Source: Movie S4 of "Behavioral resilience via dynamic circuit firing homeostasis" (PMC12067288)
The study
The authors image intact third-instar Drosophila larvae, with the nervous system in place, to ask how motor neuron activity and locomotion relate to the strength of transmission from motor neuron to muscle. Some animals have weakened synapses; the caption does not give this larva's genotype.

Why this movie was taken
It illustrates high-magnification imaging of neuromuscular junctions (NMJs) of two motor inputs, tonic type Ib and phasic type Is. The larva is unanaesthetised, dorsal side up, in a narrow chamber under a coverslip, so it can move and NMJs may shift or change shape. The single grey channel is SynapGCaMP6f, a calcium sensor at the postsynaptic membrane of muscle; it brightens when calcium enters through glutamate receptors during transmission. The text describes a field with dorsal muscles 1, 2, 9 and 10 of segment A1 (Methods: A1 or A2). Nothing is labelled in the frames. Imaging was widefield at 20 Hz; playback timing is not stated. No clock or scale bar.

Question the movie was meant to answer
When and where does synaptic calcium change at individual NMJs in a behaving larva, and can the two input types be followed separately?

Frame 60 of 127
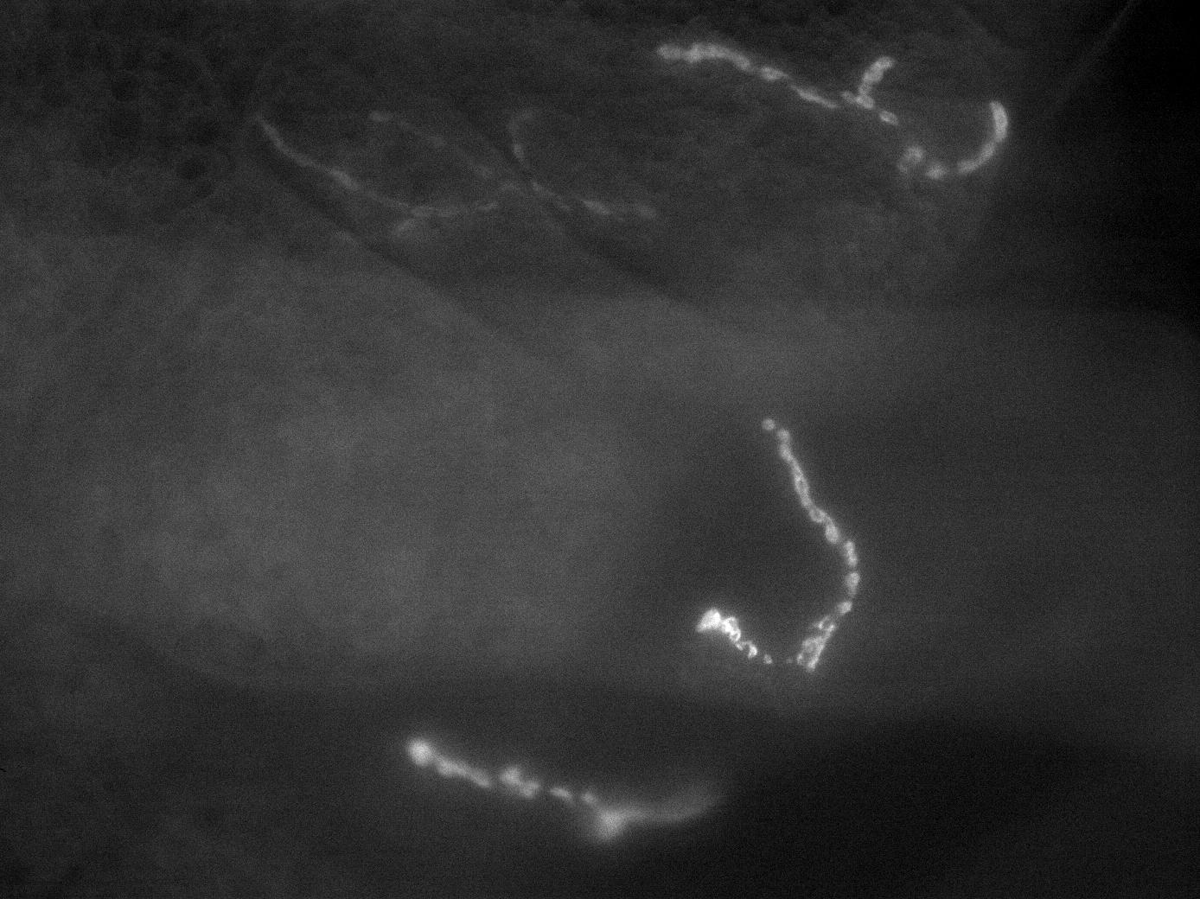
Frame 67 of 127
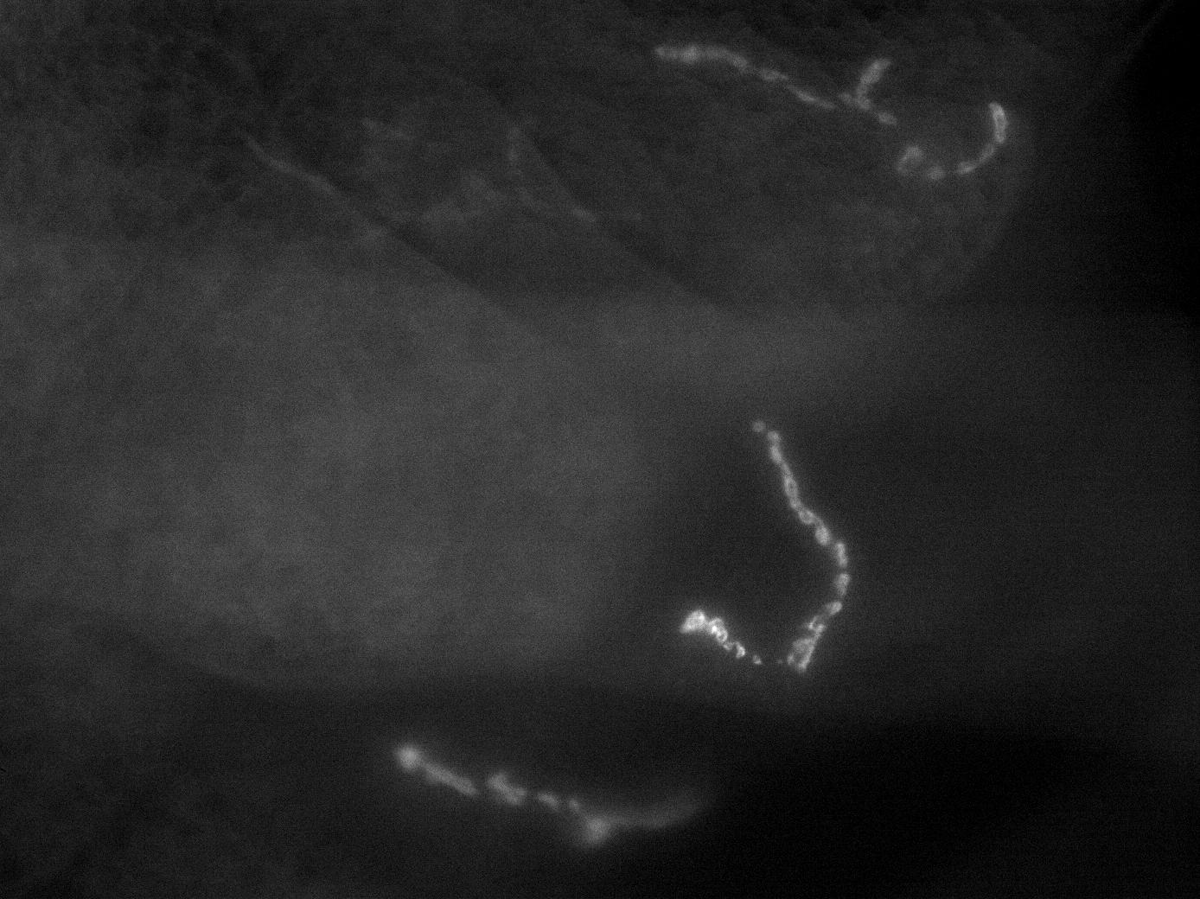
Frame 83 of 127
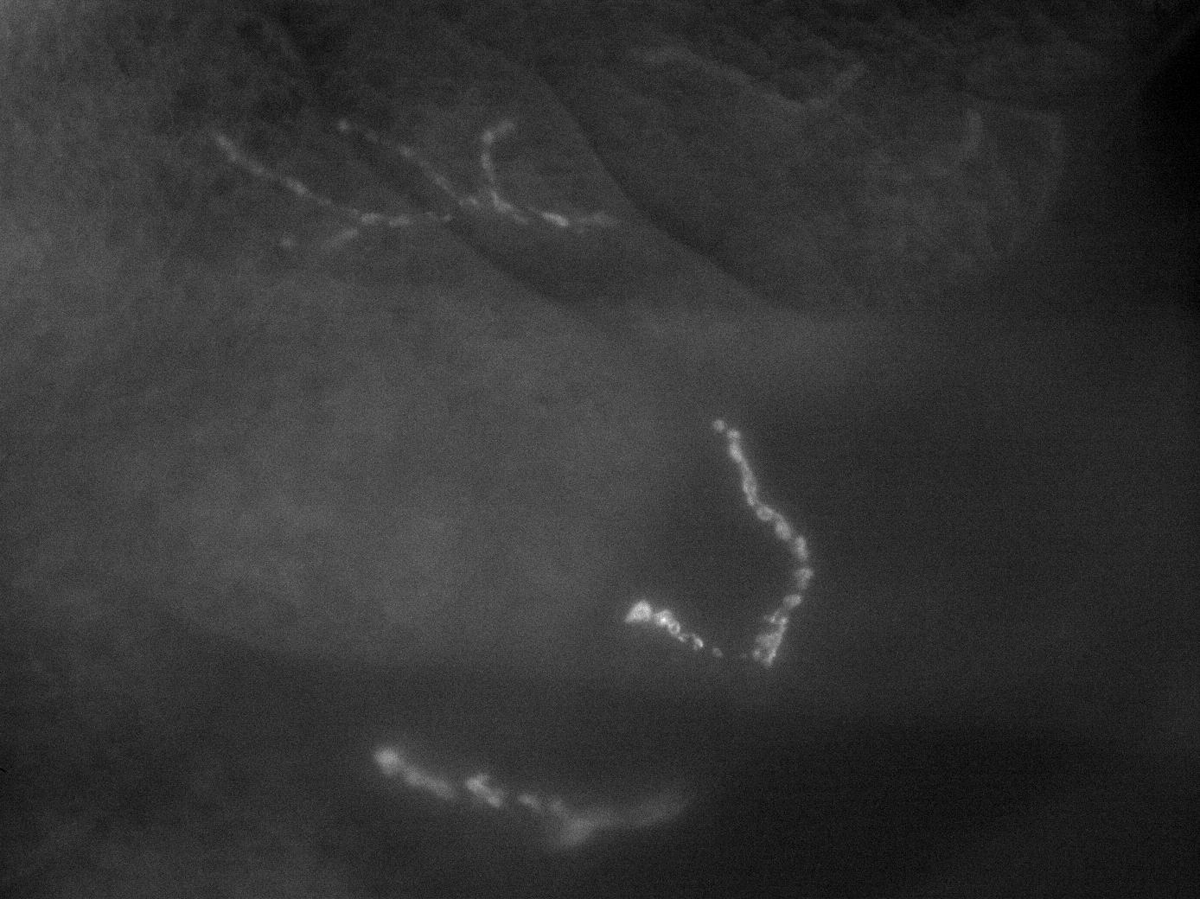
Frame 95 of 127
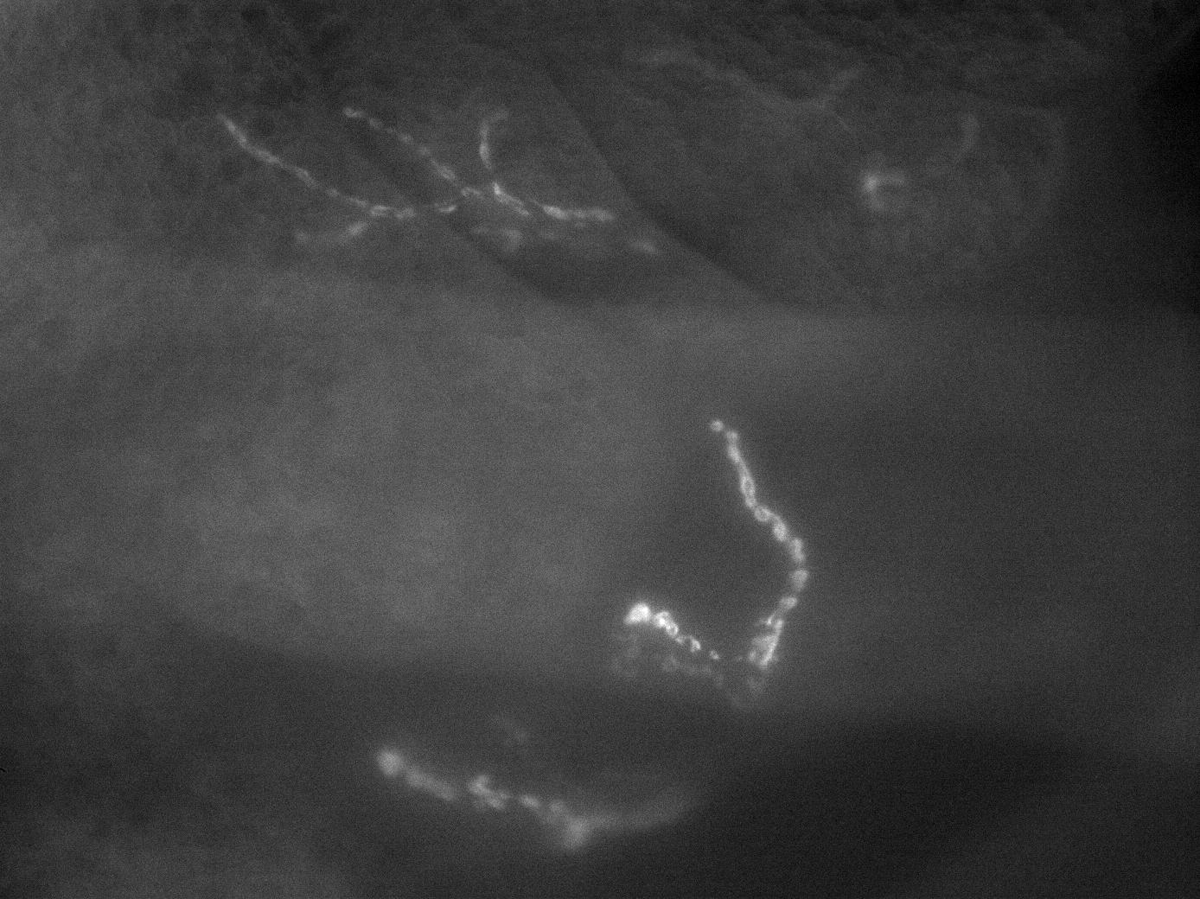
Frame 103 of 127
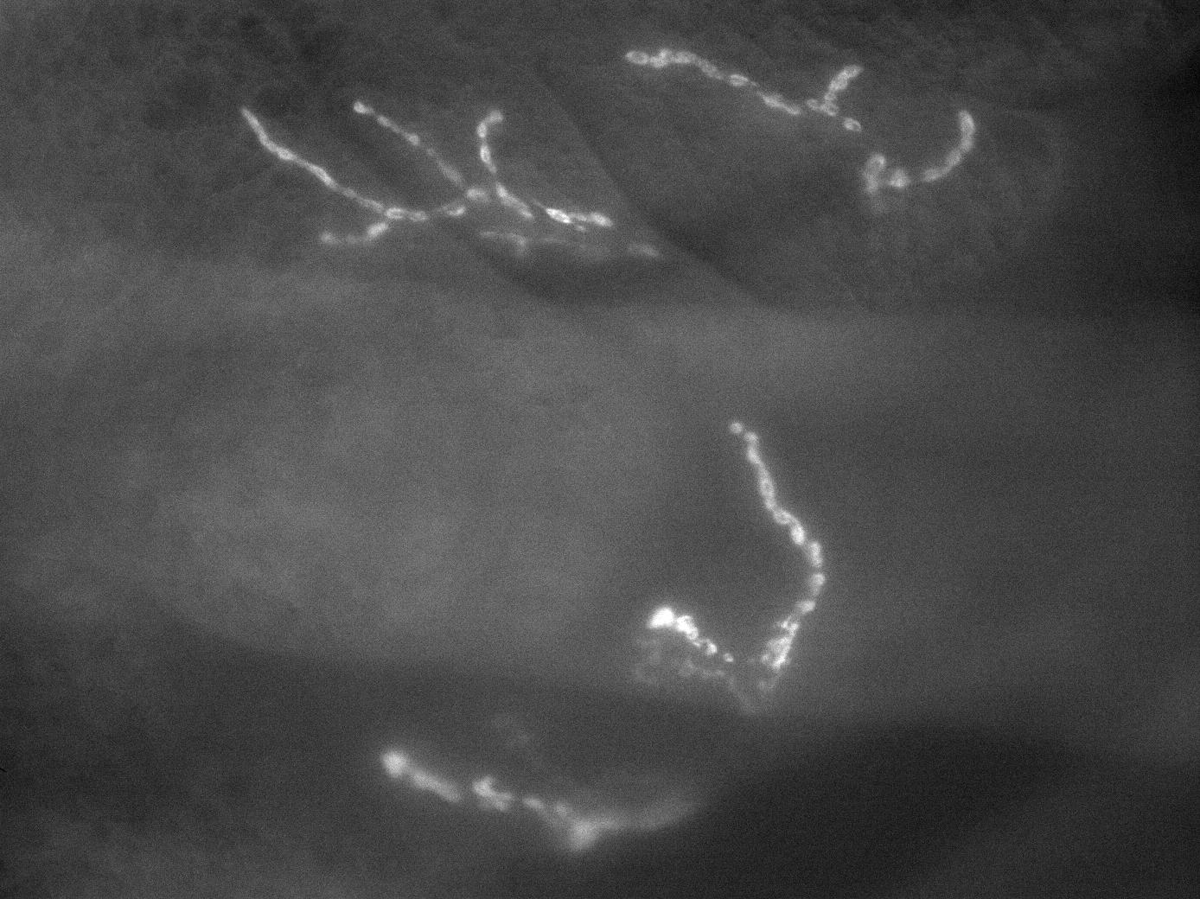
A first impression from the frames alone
The presumed Is input is engaged in grades: one flash in the first bout, repeated flashes, then sustained activity in the second, stronger contraction. Seen: the small boutons flash once around 53-57 even though the large-bouton arbors have been strongly active since about 27. In the second bout they flash in three episodes (84-95), then stay lit to about 116. The first bout gives modest shortening under the chain, the second clearly more. Inference: sustained tonic drive alone may support modest shortening, with phasic drive added when more force or speed is needed. The shared timing at four places supports one branching axon. Order and correlation do not prove that Is adds the force.

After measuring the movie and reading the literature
Shared phasic input once fired before tonic partner
In one living fly larva, small synaptic sites that probably belong to one shared "burst" motor neuron flash together at four places, but how strongly they are active does not consistently match how much the muscles shorten, and in one of eight cases they came on before the steady neuron beside them.

Limits first. This is one larva, two bouts and four arbors; nothing labels the phasic (Is) neuron, nothing is silenced, force is not measured, and no other movie of the paper resolves Is terminals. Cause cannot be tested here.

The flashes are real. After motion correction the small boutons beside the chain jump 18 s.d. at frames 53-54 and are nearly back at 58. The flash is present at 4 of 4 places, although at the hook it appeared only after realignment and at the fine arbor it is weak. In the second bout there are two pulses (84-87, 88-92), then a rise at 94 that becomes sustained activity fading after 115. The third "flash" is the start of that phase. Shared timing (correlations 0.57-0.91) fits one branching axon; the Is identity is inferred from the paper's description of smaller, dimmer Is terminals.

The force reading does not follow. Shortening was larger in the second bout at 2 of 3 arbors: fine arbor 9% then 20%, hook 2% then 5%. Under the chain it was equal, 134 to 109 and 134 to 108 pixels, although the small-bouton signal was roughly three times larger and much longer. In the first bout, 24 of 25 pixels had gone before the flash. The second bout's pulses came with the chain at full length. Tonic (Ib) brightness rose in the same two arbors that shortened more, and not in the chain, so Ib explains the pattern at least as well. Saturation, neighbouring segments and a possible shortening limit all weaken this comparison, and Is does add force when nerves are stimulated.

Tonic first, phasic later is known: the source states it, plots both inputs, and a review attributes it to earlier imaging and excitability studies. Six of 8 arbor-bouts here follow it and one is simultaneous.

One does not. From frame 84 the boutons under the hook are active while the hook's Ib arm stays at floor to 97 and rises at 99. The step there is 9.8, against a maximum of 3.6 at 45 control positions. Two results hold the claim back. One Ib site rose slightly (+2.3, against about +30 later), so Ib may not be wholly silent. And although the boutons move with the nearest hook Ib bouton to 1.1 pixels, they follow the far hook end less well (6.2) than the fine arbor (3.3-4.5), so an overlapping muscle, as drawn in Fig. 3A, remains possible. I found no report of Is leading Ib in passages read; Newman 2017, the key earlier imaging paper, was not opened.

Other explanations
(1) Graded Is drive adds force or speed (about 20%): see above. Is ablation cuts nerve-evoked force by 53% at 150 Hz (PMC7424871), so a contribution is plausible in general.
(2) Focus or motion artefact (under 3%): against, one-frame onset at four sites, no movement step at 53 or 84, position controls at the hook.
(3) Is continuously active in bout 1 but hidden by Ib glare (about 7%): a faint outline is visible in averaged frames 39-49 and also 76-82; chain trace is equal in the two windows (2.25 vs 2.35), which fits resting sensor light or halo. At the lowest arbor it is higher in 43-51 than in 75-82 (1.46 vs 0.36), which goes the other way, so a low rate is not excluded.
(4) Other terminals, such as distal Ib or type II (about 10%): type II also spans several dorsal muscles and is active before or during Ib bouts (PMC11725921); bouton size and the paper's description favour Is.
(5) For the hook lead only: the boutons sit on an overlapping muscle (about 30%). Fig. 3A draws muscles 2/10 and 1/9 as overlapping. Against: over frames 99-118 the boutons move with the nearest hook Ib bouton to 1.1 px rms while both travel about 23 px, versus 4.5 px relative to the fine arbor's Ib. But the match is worse with the rest of the hook arbor (6.2 px with its far end, 2.8 px with the upper branch) and 3.3 px with fine-arbor small boutons, so closeness alone could explain it. Not settled.

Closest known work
Nearest opened: PMC7772194 (review). Same: Ib engaged earlier than Is in locomotion (citing Newman 2017), low-threshold Ib before high-threshold Is (Choi 2004, Schaefer 2010), Is predicted to coordinate muscle groups. Left as new: 1 of 8 arbor-bouts here in the reverse order, and Is pulses before shortening of the chain.
PMC12067288 (source, opened): same preparation, abrupt Is and slow Ib; no per-bout relation of Is to shortening.
PMC7424871 (opened): one Is neuron drives several dorsal muscles; ablation lowers evoked force. Differs: nerve stimulation.
PMC6994239 (opened): MNISN/RP2 targets 1/2/3/4/9/10 and others, with premotor inputs partly different from the Ib neurons; no Is imaging in passages read.
PMC11725921 (opened): type II and Ib timing in vivo; no in vivo Is timing in passages read.
PMC11292952 and PMC3022017 (opened): no Is versus Ib order in passages returned.
Newman 2017 and Schaefer 2010 were not opened; Newman's in vivo traces are the likeliest prior example.

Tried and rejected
A check failed. Region registration and the first traces misaligned fine and hook arbors in bout 1, giving a false negative for the hook flash; landmark tracking recovered it. Difference-image pixel choice is circular and used only as visual support at the fine arbor. Co-movement test of muscle identity at the hook was not decisive. In S3, small branches near the lower arbors appear by frames 112-118 but their type cannot be assigned. Frames were not converted to seconds because playback speed is not stated.

